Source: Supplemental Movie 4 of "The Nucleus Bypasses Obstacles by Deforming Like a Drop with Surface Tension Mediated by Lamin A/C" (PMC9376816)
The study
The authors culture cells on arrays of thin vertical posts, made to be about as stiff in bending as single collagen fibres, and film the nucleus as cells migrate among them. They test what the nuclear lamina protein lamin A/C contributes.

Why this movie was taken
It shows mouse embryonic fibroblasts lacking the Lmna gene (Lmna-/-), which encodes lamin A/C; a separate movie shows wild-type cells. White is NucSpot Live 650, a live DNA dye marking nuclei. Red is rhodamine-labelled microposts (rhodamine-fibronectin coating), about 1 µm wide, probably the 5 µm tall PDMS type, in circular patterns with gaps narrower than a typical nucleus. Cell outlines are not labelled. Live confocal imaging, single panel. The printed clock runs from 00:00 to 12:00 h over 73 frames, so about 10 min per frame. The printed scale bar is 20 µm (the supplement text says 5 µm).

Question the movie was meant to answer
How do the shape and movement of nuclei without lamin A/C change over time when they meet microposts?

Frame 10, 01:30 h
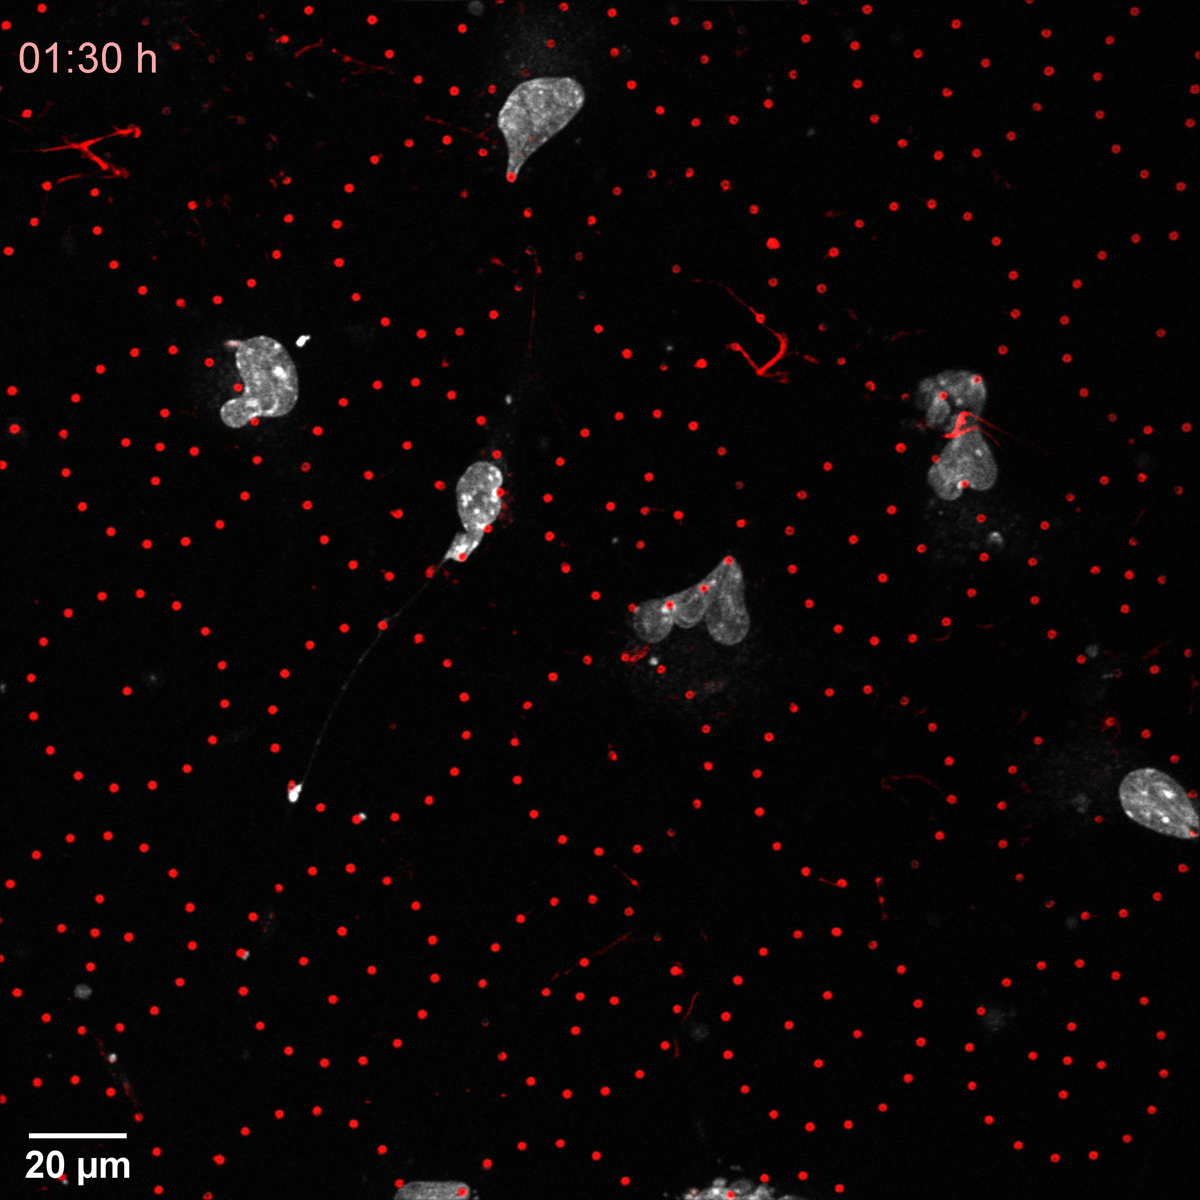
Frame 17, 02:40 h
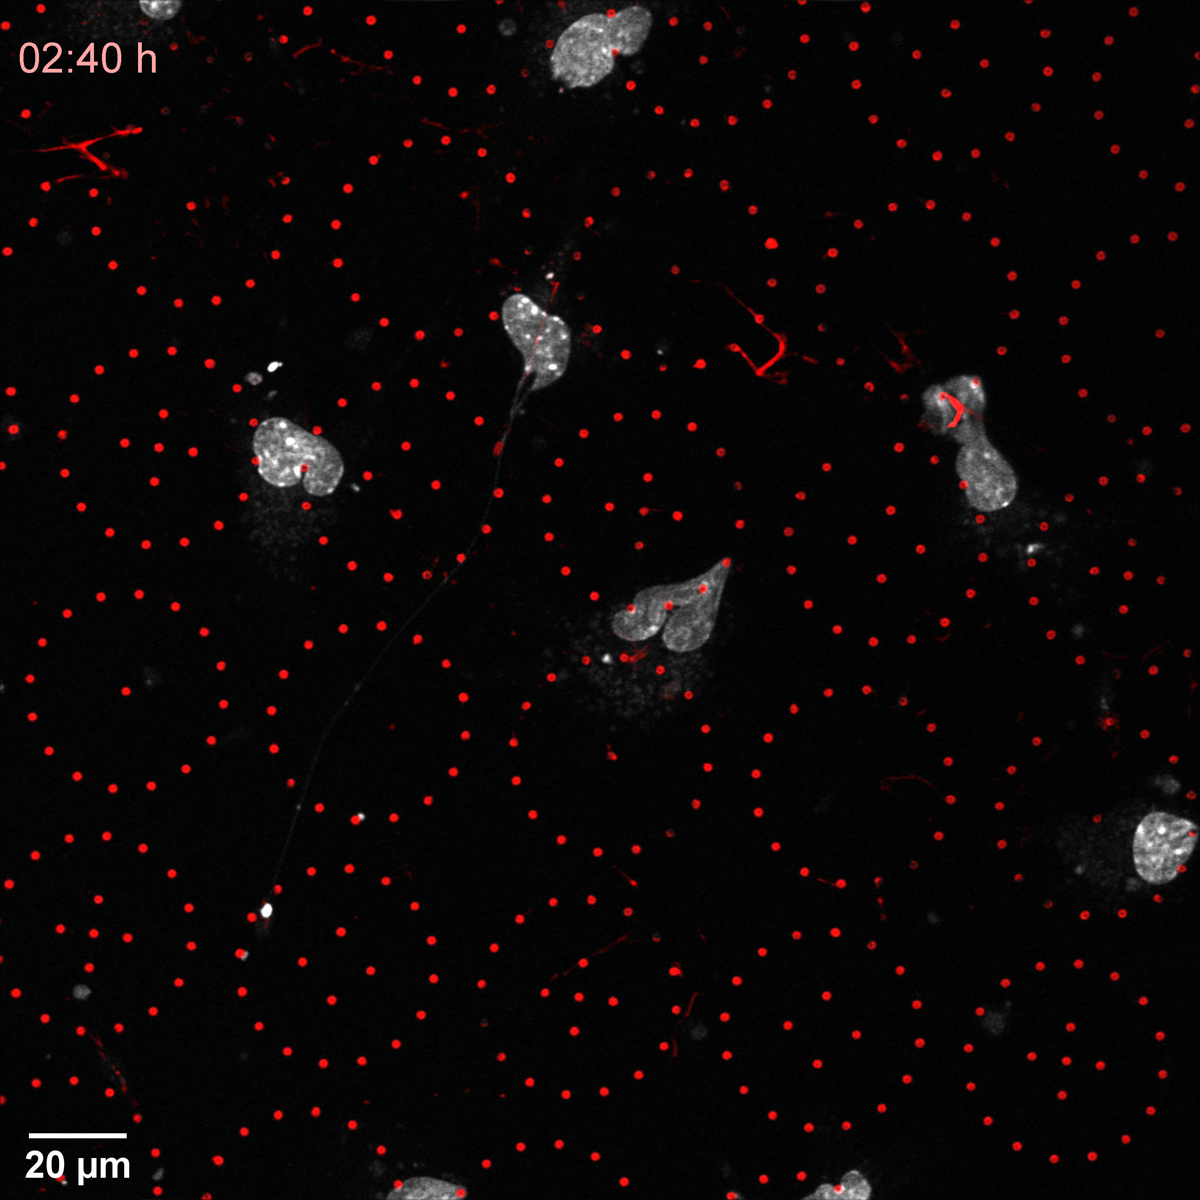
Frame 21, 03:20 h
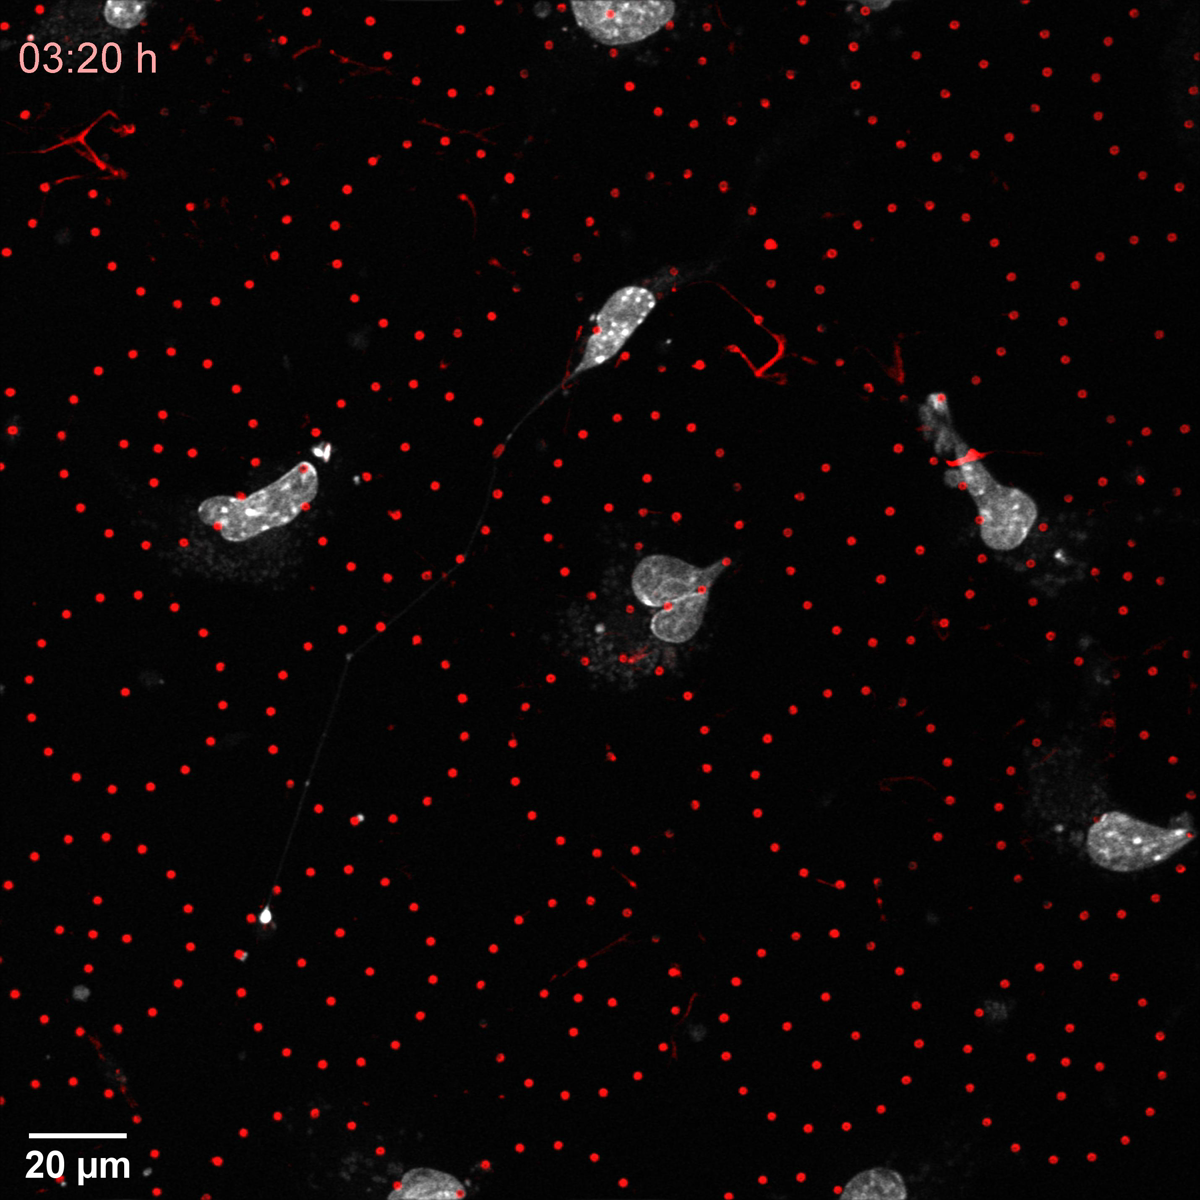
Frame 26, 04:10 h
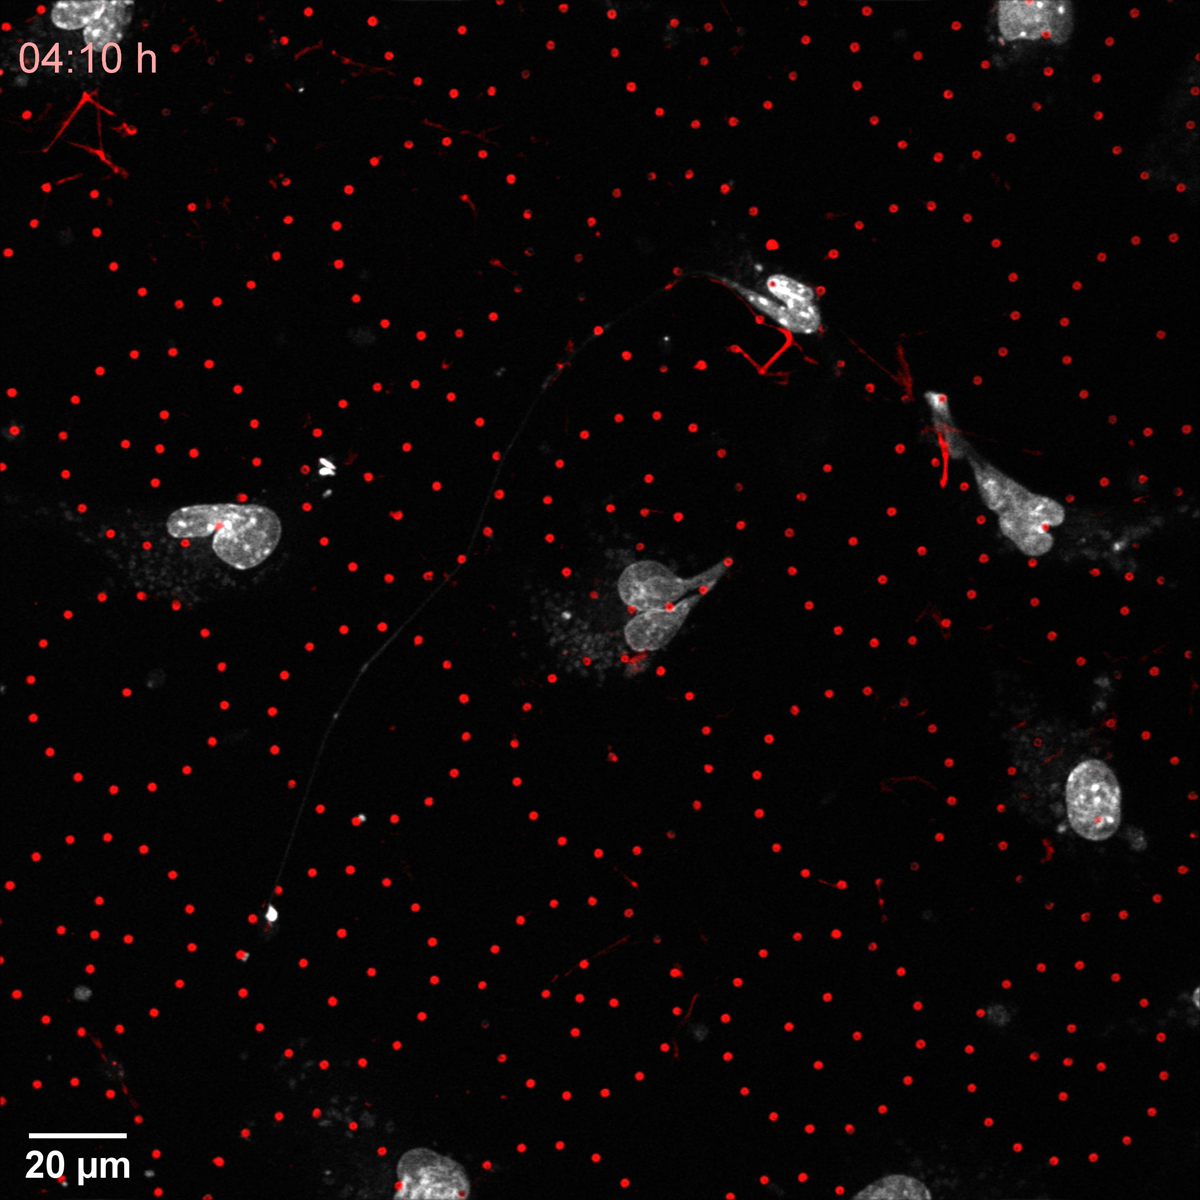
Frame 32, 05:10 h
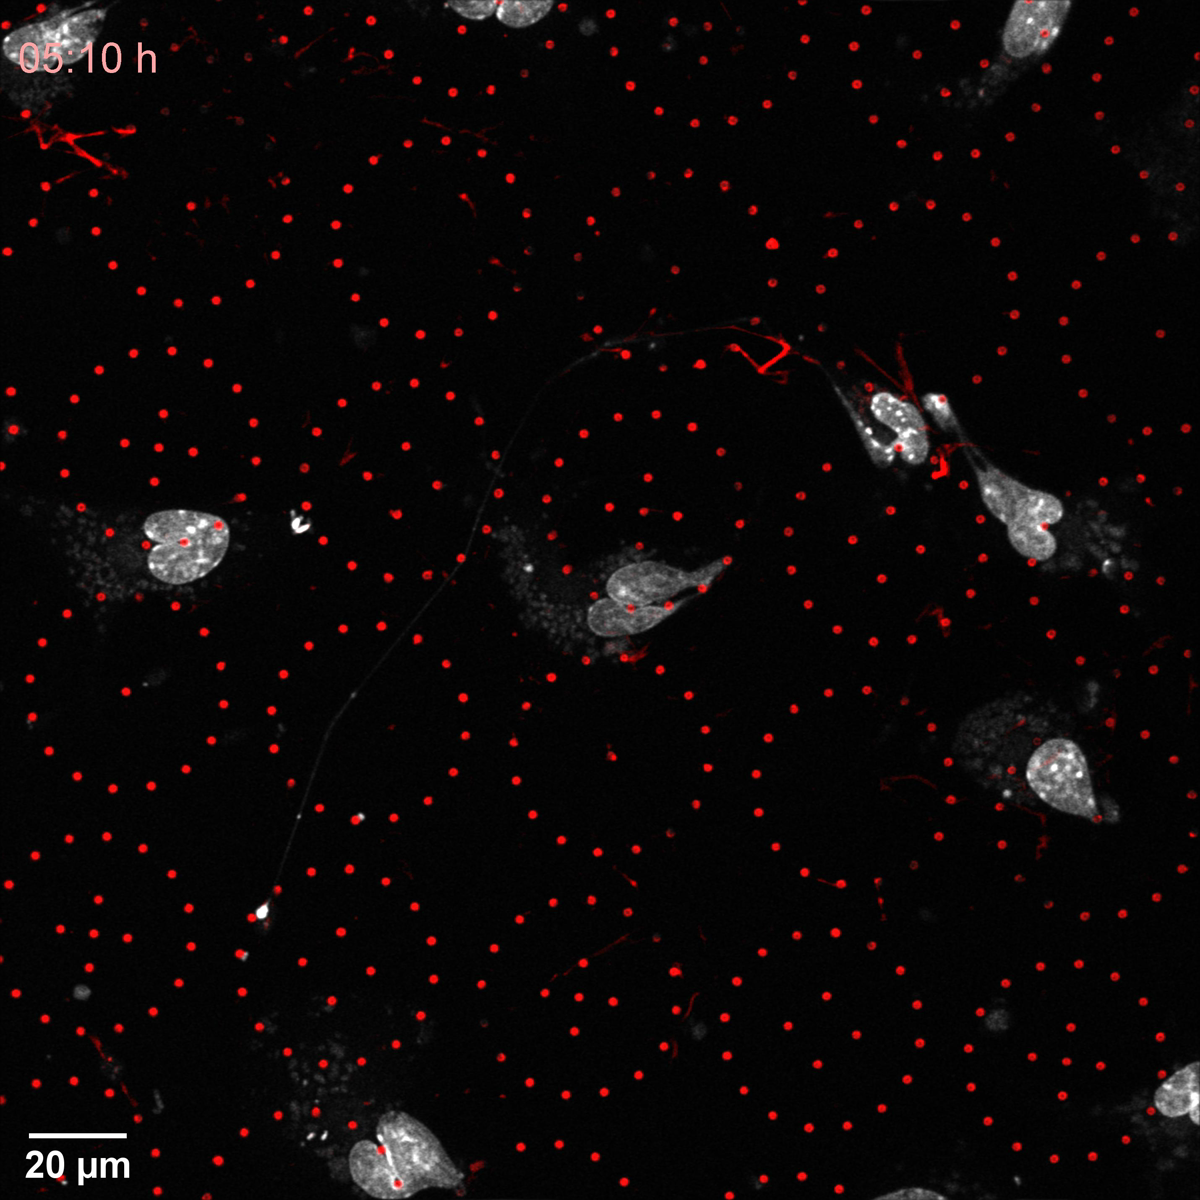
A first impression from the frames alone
A DNA-positive thread persists for over 10 hours and reaches roughly 300 µm by the printed scale bar without a visible break. Seen: the thread lengthens as the nucleus travels and remains continuous where visible. Established: loss of lamin A/C makes nuclei more deformable and fragile, so persistence rather than rupture is notable. Inference: B-type lamins, membrane supply from the ER or a surrounding cell tail may protect it. The scale is uncertain because the supplement text gives 5 µm for the bar.

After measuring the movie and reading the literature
A nucleus trails a 300-micrometre thread without breaking
In one mouse cell lacking lamin A/C, the moving nucleus stayed joined to a spot it had left by a hair-thin, DNA-dye-positive thread that grew to about 300 micrometres, bent round posts and showed no visible break during a 12-hour film, while another cell's short thread let go or broke within 10 minutes.

Nuclei without lamin A/C deform badly around thin posts. The question was whether one of them really trails a single intact DNA-positive thread of about 300 um for hours.

In one cell it does. The far end is a bright knot wrapped on a post in the opening frames. As the nucleus travels round a loop, the thread follows, kinking at posts and sometimes popping off. Traced length rises from about 30 um to 300 um at 07:50; the whole path peaks near 325 um and then shortens to 275 um. Posts lie 7.8 um apart by the printed bar, against 7.7 um published, so the scale holds. In 27 of 73 frames at least 96% of the path stands above background, with a longest blank run of 5.4 um; shifted control paths pass in 2-12%. After about frame 59 one stretch is hidden under another cell and its continuity is assumed.

Relative dye per length drops during early dye loading, then scatters about two-fold without a steady fall while length grows about eightfold. That favours new material being fed in, but display clipping and scatter forbid a stronger statement.

Is persistence general? No. Of three cells with anchored threads, one kept a long one, one lost a roughly 25 um thread in a single 10-minute step, and one was unfinished at the end. No such thread was seen by eye in the wild-type field, but my automatic counter missed much of the known thread in early frames, so wild-type absence is not proven.

What protects the thread is untested. The best lead is the cell's own tail: a faint granular remnant beyond the knot drew up to it, and the knot was pulled back about 25 um onto it. There is no membrane, envelope or histone label. B-type lamins and ER supply cannot be addressed. A bridge left from a faulty division remains possible because the origin predates the film, although there is no second nucleus and two other cells make threads from lobes held at posts.

The paper describes wispy and long extensions and entanglement, and Figure 6C seems to crop a different cell of this film. I found no report of the long thread in what I read; supplementary figures were read as captions only. Known relatives are chromatin protrusions in Lmna-null muscle, micron-scale chromatin streams in neurons and cytokinetic bridges (abstract). This is an extreme case, in one cell, of a known behaviour.

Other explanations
1) Chromatin bridge left by a faulty division, with the knot as remnant (about 18%). For: present at frame 1; bridges in dividing cells bear tension (abstract, PMC12528419). Against: no second nucleus at the far end; 2 other cells make threads from lobes on posts.
2) Mainly a cytoplasmic trailing fibre carrying dye, with little DNA (about 12%). For: the dye marks granules, and a tail exists beyond the knot. Against: continuous with the tapered nucleus; knot as bright as chromatin; wild-type granular tails look dim.
3) Naked chromatin stuck to fibronectin fibrils (about 5%). For: the upper stretch runs along red fibrils. Against: most of the path is off fibrils and slides freely over posts.
4) Several segments joined by eye or tracer (under 2% before frame 59). Against: a check with shifted-path control. For the stretch hidden under another cell after frame 59 this cannot be excluded.

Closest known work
Nearest opened: PMC9376816 (source): same cells, wispy and long extensions, entanglement. Left as new: one thread trailing a travelling nucleus, its measured length (about 300 um), its duration and its behaviour on posts.
PMC11111808 (opened at passages): chromatin protrusions in Lmna-KO muscle nuclei, reduced by early lamin A; same gene, but counted as a fraction of myofibre nuclei, no long threads in migrating cells.
PMC12904361 (opened at passages): herniated chromatin streams several microns long in migrating neurons, through ruptured envelope and plasma membrane; other genotype, far shorter, electron microscopy.
Abstract only: PMC12528419 (chromatin bridges under tension, protected by actin), PMC4718638 (chromosome bridges rarely break in anaphase), PMC12910434 (lamin-depleted endothelial nuclei, drop model).
From memory only, untested: interphase chromatin bridges of over 100 um lasting hours.

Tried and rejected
Scale error: rejected by post spacing. First continuity test: its null was contaminated by neighbouring nuclei and it gave below-threshold runs up to 43-52 um; replaced by a robust null. Script crash. Thin-end detection failed at the self-crossing in frames 50-64, and own-nucleus segmentation failed in frames 60-68. Wild-type thread counter: failed its positive control on early Movie 4 frames, so its result is not used as proof of absence. Nucleus caught on its own old thread: the old strand stays straight while the nucleus bends beside posts, so no interaction shown. Tension from post deflection: the mean 0.27 um shift ranks only at the 94th percentile of all posts, is driven by a two-frame event with a neighbouring cell present, and other kink posts rank at 76-92%; rejected as a measure. Drift: sd 0.5-0.6 px.

